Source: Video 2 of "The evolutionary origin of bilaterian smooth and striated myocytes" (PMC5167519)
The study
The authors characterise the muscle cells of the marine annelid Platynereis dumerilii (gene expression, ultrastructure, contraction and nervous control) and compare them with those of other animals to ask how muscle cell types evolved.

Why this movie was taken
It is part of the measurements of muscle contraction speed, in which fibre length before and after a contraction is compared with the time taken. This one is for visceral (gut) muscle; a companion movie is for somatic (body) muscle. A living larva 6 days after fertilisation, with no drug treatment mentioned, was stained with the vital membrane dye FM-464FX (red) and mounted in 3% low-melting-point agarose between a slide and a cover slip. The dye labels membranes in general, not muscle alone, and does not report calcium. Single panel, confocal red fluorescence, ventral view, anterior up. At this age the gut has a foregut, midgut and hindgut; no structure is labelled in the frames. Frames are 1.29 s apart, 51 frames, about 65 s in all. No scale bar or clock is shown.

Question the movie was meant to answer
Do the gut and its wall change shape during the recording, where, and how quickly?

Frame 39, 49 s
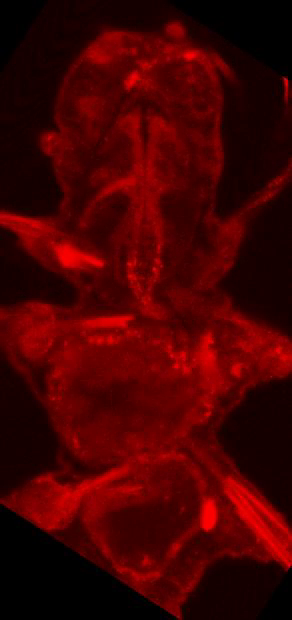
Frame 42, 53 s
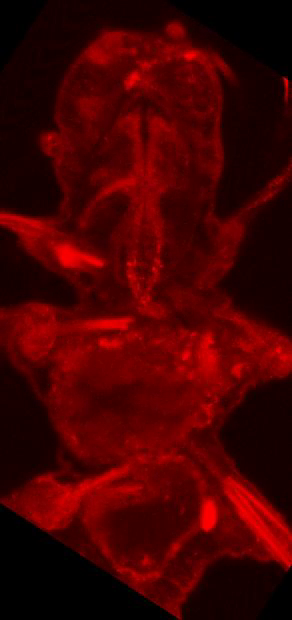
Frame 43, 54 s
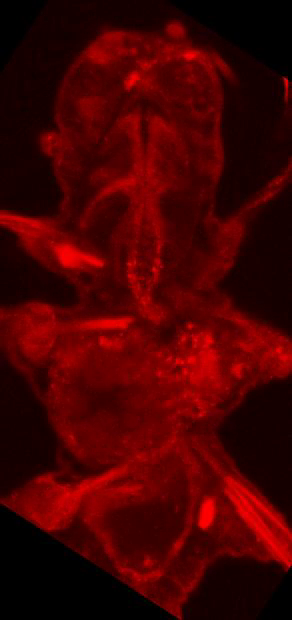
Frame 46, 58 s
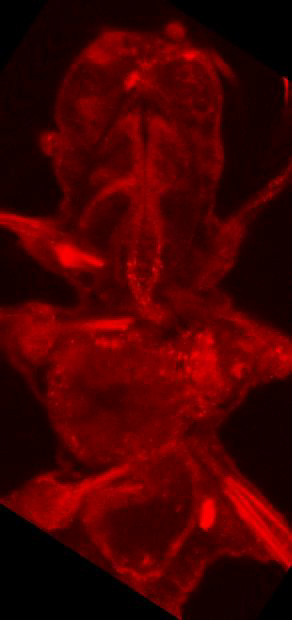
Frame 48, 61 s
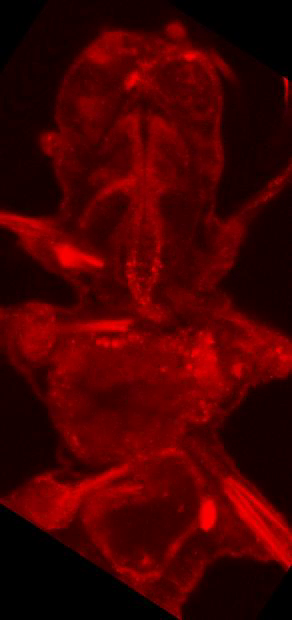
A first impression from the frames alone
A one-sided squeeze spans both gut chambers while the opposite flank holds. Seen: between 53 and 54 s the midgut flank, its rear corner and the posterior compartment's wall all move inward on one side. They stay in for a few seconds and are largely released by 61 s. The chaeta-side flank stays in place or bulges slightly. A ring of evenly active circular muscle should narrow both sides. Inference: visceral muscle may be recruited by longitudinal sector, for example through a left or right nerve supply or electrically coupled fibres along one flank, producing bending or mixing instead of propulsion. A tilted optical section or a one-sided pull from the body wall could look similar.

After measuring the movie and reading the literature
One side of a worm larva's gut squeezes
Once in a 65-second movie of one worm larva, the right side of the midgut pulled in for about five seconds while the left side did not; a young gut with incomplete muscle could do this, but no test here shows which muscle acted.

What cannot be decided comes first. There is one large one-sided event in one larva in one plane, with no calcium signal, no nerve block at this age and no second larva. Which muscle acted is untested.

The midgut half of the observation is real. In the single step from 53 to 54 s the right flank moves about 13 px into the gut and its rear corner about 10 px, against 0.1-0.2 px of scatter in quiet steps. The left flank moves slightly outward and the right body wall moves under 1 px. The corner shift of about 7 um at that frame is found with four of four reference frames. The later peak is less certain, 8 to 15 um, because the tissue changes appearance and matching is poor. It is mostly released by 61 s. Of 50 steps it is the only flank movement above 5 px. The head does not drift.

The hindgut half is less clean. Its right wall moves in by 4-7 um and stays in to about frame 46, but the left wall also moves in for one frame. "The opposite flank holds" is therefore true of the midgut only.

The best-supported cause is a local contraction of gut muscle on the right of the midgut. At 7 days the text describes scattered fibres round midgut and hindgut, and a cross-section shows them on the two flanks without joining above or below. Such a gut need not narrow evenly. Two figures cut the other way: the 6-day schematic draws a full grid, and smooth-muscle transcripts cover the 6-day midgut.

I first argued that the hindgut was only dragged. The wall trace shows no shortening, but its scatter hides a few per cent, and hindgut motion follows midgut motion weakly outside this event (r=0.35). Dragged or active is undecided. Thin muscle strips along each side in the 7-day anatomy leave room for the first reader's idea of a flank acting as a unit. A nerve cause has no direct support; juvenile gut waves persist under Brefeldin A and need gap junctions, which does not test the larva. A shifting optical section remains a serious rival, and a deep body muscle is not excluded.

No other movie repeats it: 0 of 3, none of them a matched test. In the drug-treated juvenile, rear waves are mostly two-sided.

The paper's Fig 4G is probably a still from this same event, with myocytes on the same flank shortening from 31 to 27 um. What remains new is the left-right comparison. Patchy contraction is known in rabbit uterus. The finding is modest.

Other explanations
1. Tilted or shifting optical section (about 18%). For: texture and bright-patch size change at frame 43 and corner template scores fall to 0.53-0.72, so out-of-plane movement is likely. Against: contours move and return while head and body wall hold.
2. Body-wall or parapodial muscle (about 12%). For: notch and gland shift about 2 px, bright patch enlarges. Against: surface moves 0.9 px against 13 px. Deep muscle not excluded.
3. One flank recruited as a unit across both chambers, by electrical coupling or nerve (about 15%, raised). For: both right walls move in one 1.29 s step and stay in together; Fig 2A at 7 dpf shows thin visceral strips along each side from midgut towards hindgut, a possible route. Against: the left hindgut wall also moves in at frame 43; 1 event only. The juvenile result (waves persist under Brefeldin A, need gap junctions) weakens a required nerve signal at 2 months but does not test 6 dpf.

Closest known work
Nearest: PMC5167519 (source, opened by passages). Same larva, flank and probably same moment; myocyte shortening measured. Left as new: only the left-right comparison and the hindgut timing, from 1 event.
PMC4307165 (opened by passages): gut contractions at 6.5 dpf in Platynereis, increased by the peptide MIP; passages read do not give sidedness; videos not seen.
PMC6882407 (opened by passages): randomly placed, irregular contraction patches on rabbit uterus, not forming rings; same patchy kind, different organ and animal.
PMC11458798 (opened by passages): embryonic mouse gut waves start at random points and spread quickly round the circumference, unlike this event.
Searches in checks (titles and abstracts only) gave no one-sided gut squeeze in an annelid larva.

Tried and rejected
Drift, bleaching, saturation: not the cause. First hindgut trace took the wrong side. Constrained trace failed at 37-38; its length is too noisy to prove passivity, so that earlier claim is withdrawn. Posterior left peak tracking unstable except row 220; replaced by flow. Video 4 edges: raw r=-0.36 was contaminated by segmentation jumps; filtered r=0.06, 0.23, 0.31 in front and middle, 0.80 at the rear; the low values are near pixel scale and not used for one-sided waves. Dark-gap areas are a threshold measure and are not used to count left-side contractions. Flow at the rear midline (17 px at frame 15) may follow texture.

